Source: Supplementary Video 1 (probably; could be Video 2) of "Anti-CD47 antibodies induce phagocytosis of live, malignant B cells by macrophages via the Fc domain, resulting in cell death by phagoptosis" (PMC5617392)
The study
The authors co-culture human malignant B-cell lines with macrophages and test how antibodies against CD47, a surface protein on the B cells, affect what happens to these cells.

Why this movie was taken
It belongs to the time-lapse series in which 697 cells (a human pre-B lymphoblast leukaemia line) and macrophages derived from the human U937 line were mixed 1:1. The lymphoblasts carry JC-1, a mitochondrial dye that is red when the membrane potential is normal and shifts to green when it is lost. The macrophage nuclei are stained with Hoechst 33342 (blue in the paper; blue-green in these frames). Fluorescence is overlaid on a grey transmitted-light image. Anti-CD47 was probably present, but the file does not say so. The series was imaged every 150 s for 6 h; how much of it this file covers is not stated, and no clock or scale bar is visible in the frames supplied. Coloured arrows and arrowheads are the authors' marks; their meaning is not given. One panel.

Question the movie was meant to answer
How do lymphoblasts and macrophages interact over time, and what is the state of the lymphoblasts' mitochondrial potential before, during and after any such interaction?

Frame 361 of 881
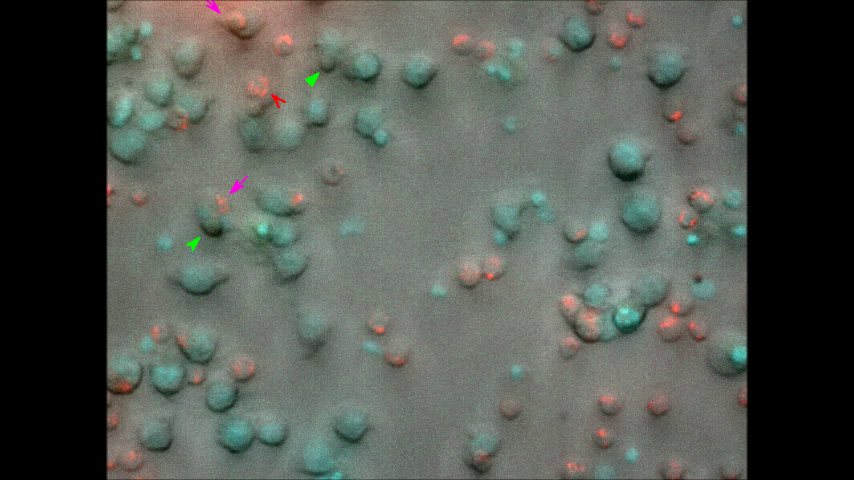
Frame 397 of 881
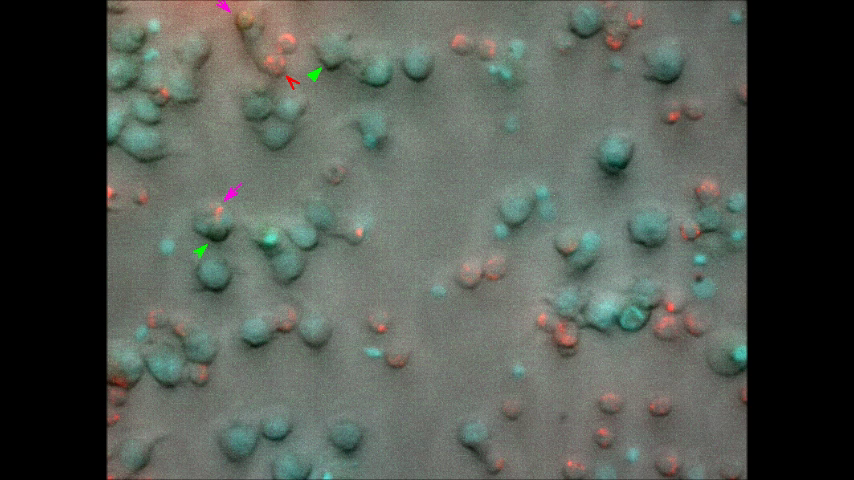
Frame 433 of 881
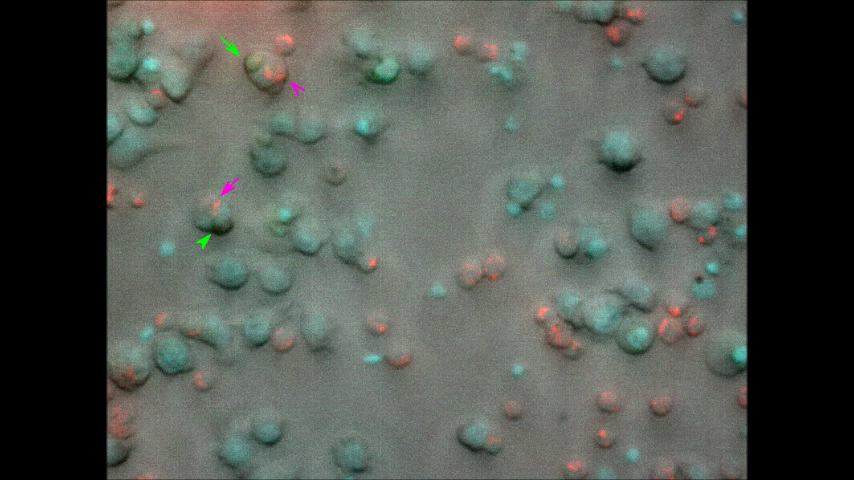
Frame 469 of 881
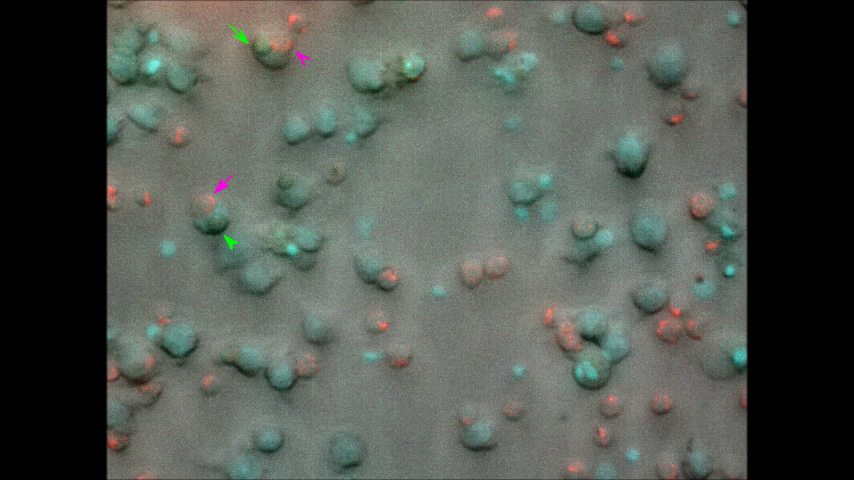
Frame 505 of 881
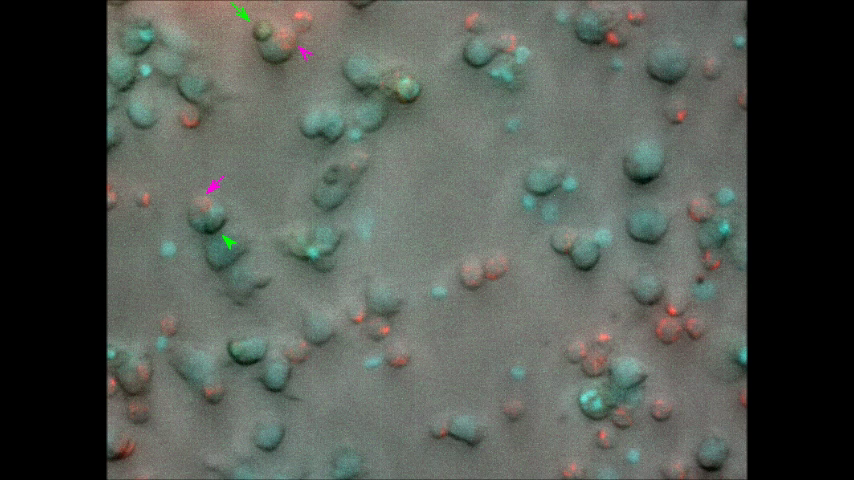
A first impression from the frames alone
One macrophage holds a depolarised older prey beside a still-polarised newer prey. Seen: in both double-captors the older prey is monomer-like while the newer one keeps JC-1 aggregates for many images, then follows. Inference: the killing step is local to each prey or phagosome and not a toxic state of the whole macrophage. Sequential multi-target uptake is known. The side-by-side mitochondrial states make one cell an internal control. Partial enclosure or overlap is not excluded.

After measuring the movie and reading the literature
One macrophage, two prey, failing in turn
In two of two marked macrophages, a leukaemia cell caught after an earlier prey had lost, or was losing, its mitochondrial charge kept its own charge for roughly 25-40 minutes before failing too, though the two states are clearly measurable side by side in only one of them.

First, what does not hold. The lower macrophage, the one named, does not by itself show two measurable states side by side. While both preys are present, its green contrast sits at the 80th percentile of 90 control pairs of an ordinary macrophage and a nearby red cell, and 2 of 15 images exceed their 90th percentile. My earlier all-positive count was biased by choosing bright spots. Enclosure, phagosome sealing and acidity cannot be tested in these flat overlays.

What holds is the order of events. JC-1 lets each lymphoblast report its own mitochondrial potential. The movie holds 44 distinct images, and four match the timed panels of Figure 3A, giving 2.5 min each. In the lower macrophage an already held prey loses red and gains green before the next lymphoblast touches (7 of 7 images with green above the ordinary 90th percentile). The newcomer stays red for about 40 min after contact, then loses red within two images and turns green in the same place. In the upper macrophage the first prey is green about 30 min after capture. The second stays red for ten more images and collapses about 25-27 min after its own capture. Here the contrast is clear: the median is above all 90 control pairs, 9 of 10 images beyond their 90th percentile. Free cells bleach slowly but keep their red across both collapses. The second movie has two further mixed-looking macrophages, one blending later, without a control test.

So in 2 of 2 macrophages the later prey outlasted the earlier one by a full delay, and in 1 of 2 both states are measured together. That contradicts a prompt toxic state of these macrophages. It does not show that killing is local to the phagosome: a slow macrophage-wide action starting at each capture, or late closure around prey at the cell edge, fits too. The lower newcomer bulges out after collapse, although the nucleus bends round it. Only one first prey could be timed here.

The authors picture the upper case: at +32.5 min the first target has ratio 0.5 beside a red second target. They report loss about 30 min after engulfment but, in the text read, never compare second with first prey. Figures 1 and 4 and the supplement add nothing on this. Phagosomes of one cell are known to mature independently (PMC9512794). What remains is a small live-prey example of a known principle, from two macrophages.

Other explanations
1. A macrophage-wide activity that acts slowly, with exposure starting at each capture. Same staggered order; not excluded. About 20% as main cause. A prompt version is contradicted in 2 of 2 macrophages.

2. The still-red prey is only partly enclosed and collapses on closure. For: both newer preys sit at the cell edge, and the lower one is a bulging sphere in i30-i43. Against: nucleus bent round it, and it stays with the cell to the end. Cannot be tested in 2D; about 35% for much of the dwell, and compatible with a per-prey clock.

3. Chance neighbours, or ordinary macrophage green read as a dead prey. For the lower pair in i14-i28 this is NOT excluded by the green signal (80th percentile of controls, 2 of 15 images beyond p90); only the earlier red-to-green history identifies the older prey. For the upper pair it is rejected (above all 90 control pairs).

4. Bleaching, focus or compression. Bleaching exists as a slow decline, but free cells hold red through i28-i31, so it does not explain the two collapses.

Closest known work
Nearest for the principle: PMC9512794 (passages opened). States each phagosome matures autonomously at its own rate even within one cell, and measures acidification of several phagosomes per cell. Differs: particles, not live prey with a viability readout.

Nearest for the data: PMC5617392 (source; text read, Figures 1, 3, 4 and supplement viewed). Pictures the mixed state and gives the per-prey delay of about 30 min.

PMC4324242 (passages): one macrophage takes up yeast in succession, each phagosome with its own comparable Rab5-Rab7 sequence. Maturation markers, not prey potential.
PMC4622648 (passages): one macrophage engulfed 5 antibody-coated lymphoma cells over 800 s; bright-field, no prey mitochondrial state in passages read.
PMC9205596 (passages): live fly germ cells acidified in cyst-cell phagosomes before DNA breakage; no older and newer prey pair in passages read.
PMC7822940 (abstract and passages): vacuole pH drops sharply around inner-cell death; no two-prey comparison in passages read.
PMC13111440 (passages): rechallenge limits uptake; not killing time.

LEFT AS NEW: only the comparison of a second prey's survival time with a first prey's in the same macrophage, n = 2 macrophages.

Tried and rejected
My first count, 15 of 15 and 10 of 10 images with positive red and green differences, is withdrawn as evidence: spots were picked as maxima, and 63% of control pairs are also positive in both. The control-pair test replaces it; the lower pair does not pass it clearly.
Global bleaching, focus or display step at the collapses: not supported.
A field-wide event, because the newer preys collapse close together (i28, i30): not supported, free cells unchanged at i28-i31.
A fixed window on two free lymphoblasts as a bleaching control: dropped, they left it after about i28.
Nine literature searches found no paper pairing prey potential by capture order within one macrophage; titles and abstracts of openly licensed papers only.

